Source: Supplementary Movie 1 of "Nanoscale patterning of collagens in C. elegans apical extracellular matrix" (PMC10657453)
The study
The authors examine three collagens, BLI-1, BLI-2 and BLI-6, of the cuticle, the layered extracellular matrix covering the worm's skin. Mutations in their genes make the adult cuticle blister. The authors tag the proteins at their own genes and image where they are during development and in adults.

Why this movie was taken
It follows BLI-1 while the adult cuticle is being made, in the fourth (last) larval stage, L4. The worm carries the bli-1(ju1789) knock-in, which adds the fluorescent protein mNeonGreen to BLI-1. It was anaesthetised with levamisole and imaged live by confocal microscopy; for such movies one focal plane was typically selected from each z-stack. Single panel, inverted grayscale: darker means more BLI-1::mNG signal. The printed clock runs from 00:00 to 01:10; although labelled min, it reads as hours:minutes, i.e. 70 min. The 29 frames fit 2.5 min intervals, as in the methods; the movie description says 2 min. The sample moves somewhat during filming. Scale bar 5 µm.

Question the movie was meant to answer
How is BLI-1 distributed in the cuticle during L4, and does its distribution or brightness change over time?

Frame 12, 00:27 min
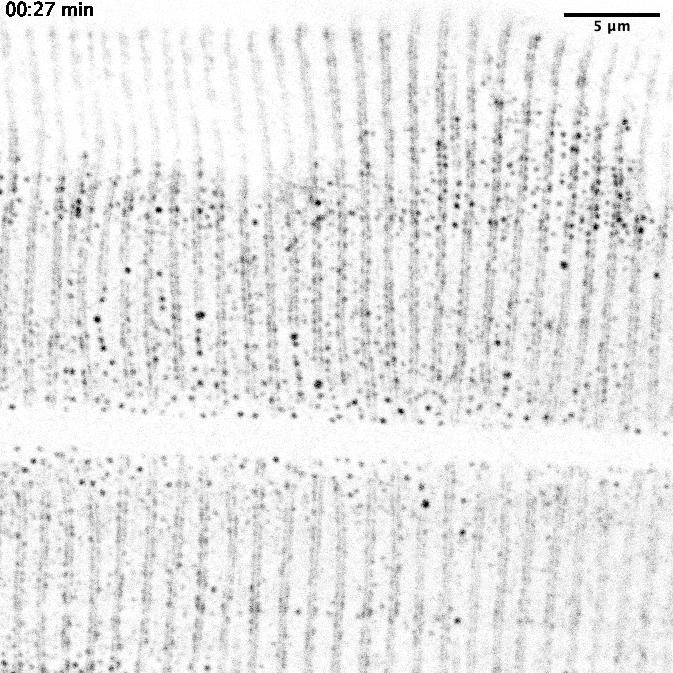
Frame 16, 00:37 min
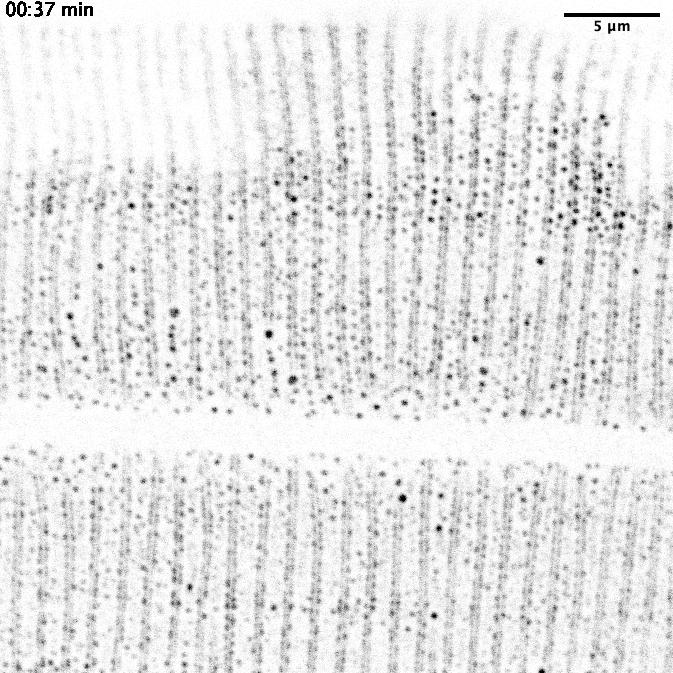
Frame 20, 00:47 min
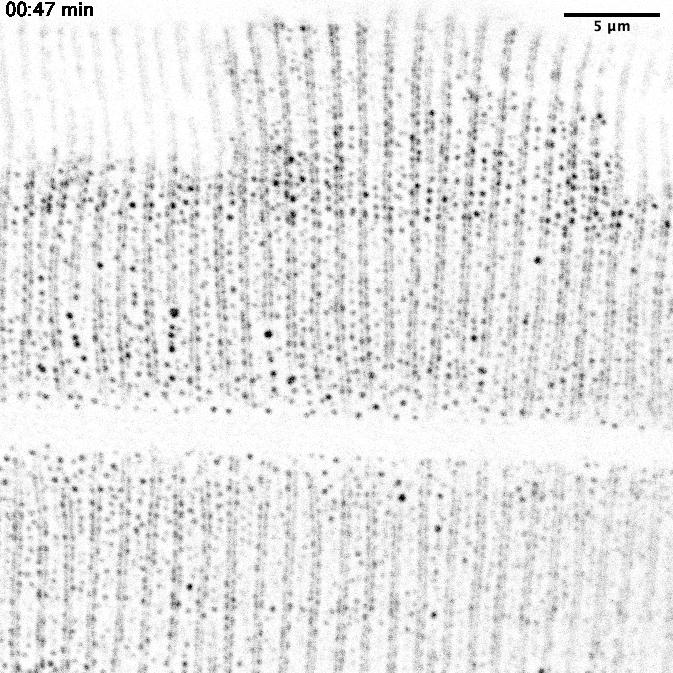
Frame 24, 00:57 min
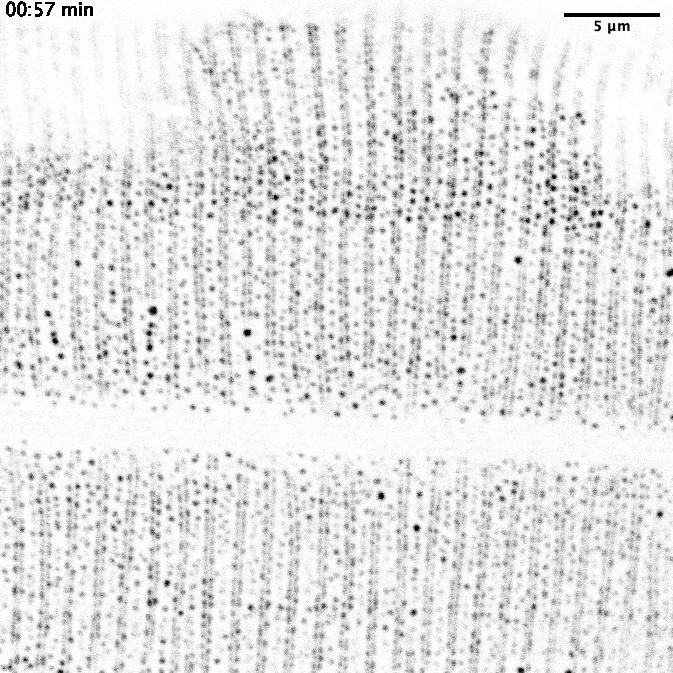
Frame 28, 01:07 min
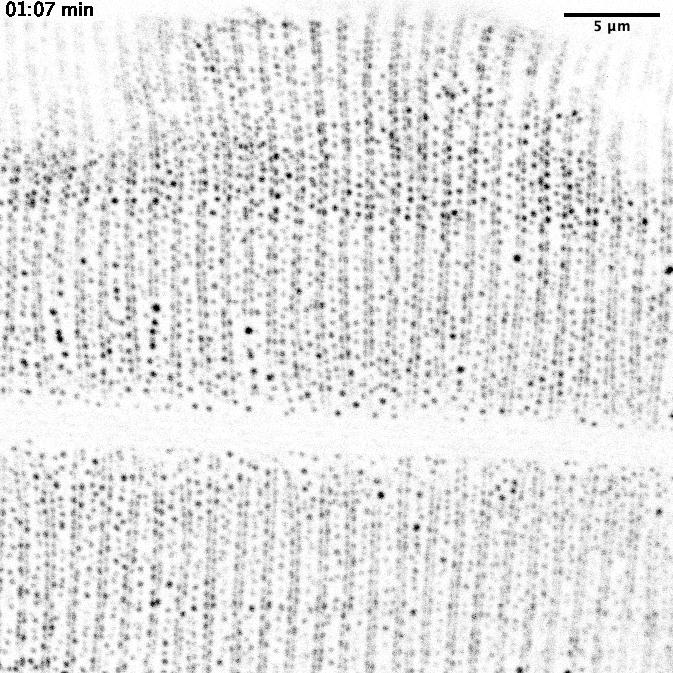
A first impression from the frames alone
The filling edge advances at one end of the patch while the other end stays nearly fixed, beside a pale zone that looks topographic. Seen: after allowing for worm drift, one edge of the filled patch advances by roughly 7-8 µm (about six annuli, by eye) from about 00:30 to 01:10, while its opposite edge stays close to fixed until a slight late gain. In the pale zones, faint bands are visible near the body edge and vanish toward the abrupt border, so the signal is lowest next to the strip rather than fading steadily outward. Inference: that dip and recovery fits cuticle that bulges or dips out of the optical section, perhaps over muscle, and the advancing edge could be a height contour as the surface changes shape. A real assembly wave along the body is the more exciting alternative. A simple tilt would tend to move both edges together, so the asymmetry needs explaining either way.

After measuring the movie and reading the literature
Collagen fills cuticle late, advancing along the body
In one filmed worm building its adult skin, a strut collagen looks nearly absent from an outer strip of cuticle and then fills it from one end at about 0.2 µm per minute; the evidence leans towards late local building, but a change in the height of the skin is not excluded.

The decisive test, fitting the cuticle surface in the raw z-stacks, could not be run: one plane per time point is published. What follows is weight of evidence from one event in one animal.

As the adult cuticle forms, BLI-1 appears as bands flanking each furrow that break into strut puncta. In Movie 1 an outer zone stays pale except for a filled patch. The patch does grow at one end. After drift removal, successive 24-pixel bins fill in order from about 27 to 60 min, giving 0.2 µm/min over 7.5 µm. The opposite edge stays within 0.9 µm at y 120-150 but wanders in other bands. The zone is dimmest in its middle, not exactly at the strip.

Four results favour truly late collagen. The body outline, which the optical plane must cross, is dim in pale columns and brightens two- to threefold as the front arrives. Behind the front a smooth pedestal comes first and puncta gain contrast 10-20 min later, when the old patch is already punctate. In zone A, blurring the mature image to the measured spot width does not reproduce this. In Movie 2 (BLI-2) a similar pale zone fills with sharp spots that grow eightfold at nearly constant width, and an early-L4 BLI-6 projection shows similar dark zones.

Several results go the other way. The front's advance correlates with residual sample motion (r=0.56). The body outline shifts outward by about half a micrometre, more at one position, and one patch column also brightens. In zone B spots narrow and simple blur nearly fits at f26. Movie 2's pale zone lacks a diffuse-first phase and fills all at once, without a front. BLI-1 projections in Fig. 4a show no such zone. A plane passing from diffuse epidermal signal into cuticle could also show pedestal before puncta. I therefore keep height change at about one in three.

Seen: the edge, the dim zone and the order of pedestal and puncta. Inferred: that the zone overlies muscle, where epidermis is thin. Untested: why the front has a direction.

The paper reports lateral-first order for BLI-6, patchy BLI-2 bands and asynchrony, but I found no BLI-1 front or delayed zone in its text or Fig. 4. I class this as a new case of a known kind. Projections of the authors' stacks at 0, 30 and 70 min would decide: a real lack stays pale, a height effect disappears.

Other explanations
1. Height contour of a bulging or sinking surface (the first reader's preference), ~32%. For: single plane, levamisole, flank curves away, front steps go with residual motion, outline shifts outward, spots narrow in zone B, and a plane passing from diffuse epidermal signal into cuticle could also give pedestal before puncta. Against: outline brightening, zone A blur test, Movie 2 growth at constant width, BLI-6 projection. A mixture, with focus adding to the speed, is possible.
2. Simple tilt, drift or stage focus, ~5%. Against: right edge steady at y 120-150, lateral region mean 28-32 from f3.
3. Display scaling or bleaching, ~2%. Against: whole-image median 16-18 throughout.
The remainder is unassigned. Within the best explanation, local secretion and spread of BLI between old and new cuticle cannot be told apart.

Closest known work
PMC10657453 (source, opened): nearest. Same band-to-puncta sequence and, for BLI-6, the same lateral-first order. Left as new: late filling of the outer zone for BLI-1 (one movie) and BLI-2 (one movie), and for BLI-1 a direction along the body and a rate.
PMC11304992 (review, passages read): epidermis over muscle is very thin and rich in hemidesmosomes; no filling order in those passages.
PMC11529277 (passages read): EPIC-1/2 in adult struts; no regional timing in those passages.
PMC13225626 (passages read): DPY-6 as furrow blueprint; no muscle-zone lag in those passages.
PMC10538796 (one passage read): proprotein convertases including BLI-4 in the first cuticle; no pale zone there.
PMC10010689 (not opened, abstract only): lateral versus dorsoventral attachment differs.
Seven searches found no report of an advancing strut-collagen front; limited to titles and abstracts.

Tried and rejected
A half-of-plateau contour misled before f11 because the plateau itself rises, so per-bin rise times were used. Single faint-spot fits were noise-dominated, so tracked spots were stacked. The first stacking script returned nothing and was rerun in parts. Outline values at x<156 late in the movie are probably contaminated by the shifted clock label and were not used. Outline position is not a clean stability control, since it drifts outward and hits the measurement limit at far left. Seam width was too noisy to gauge roll. Movie 2 spot widths before f24 are too noisy to use. Annulus positions were listed but not used to infer slope.

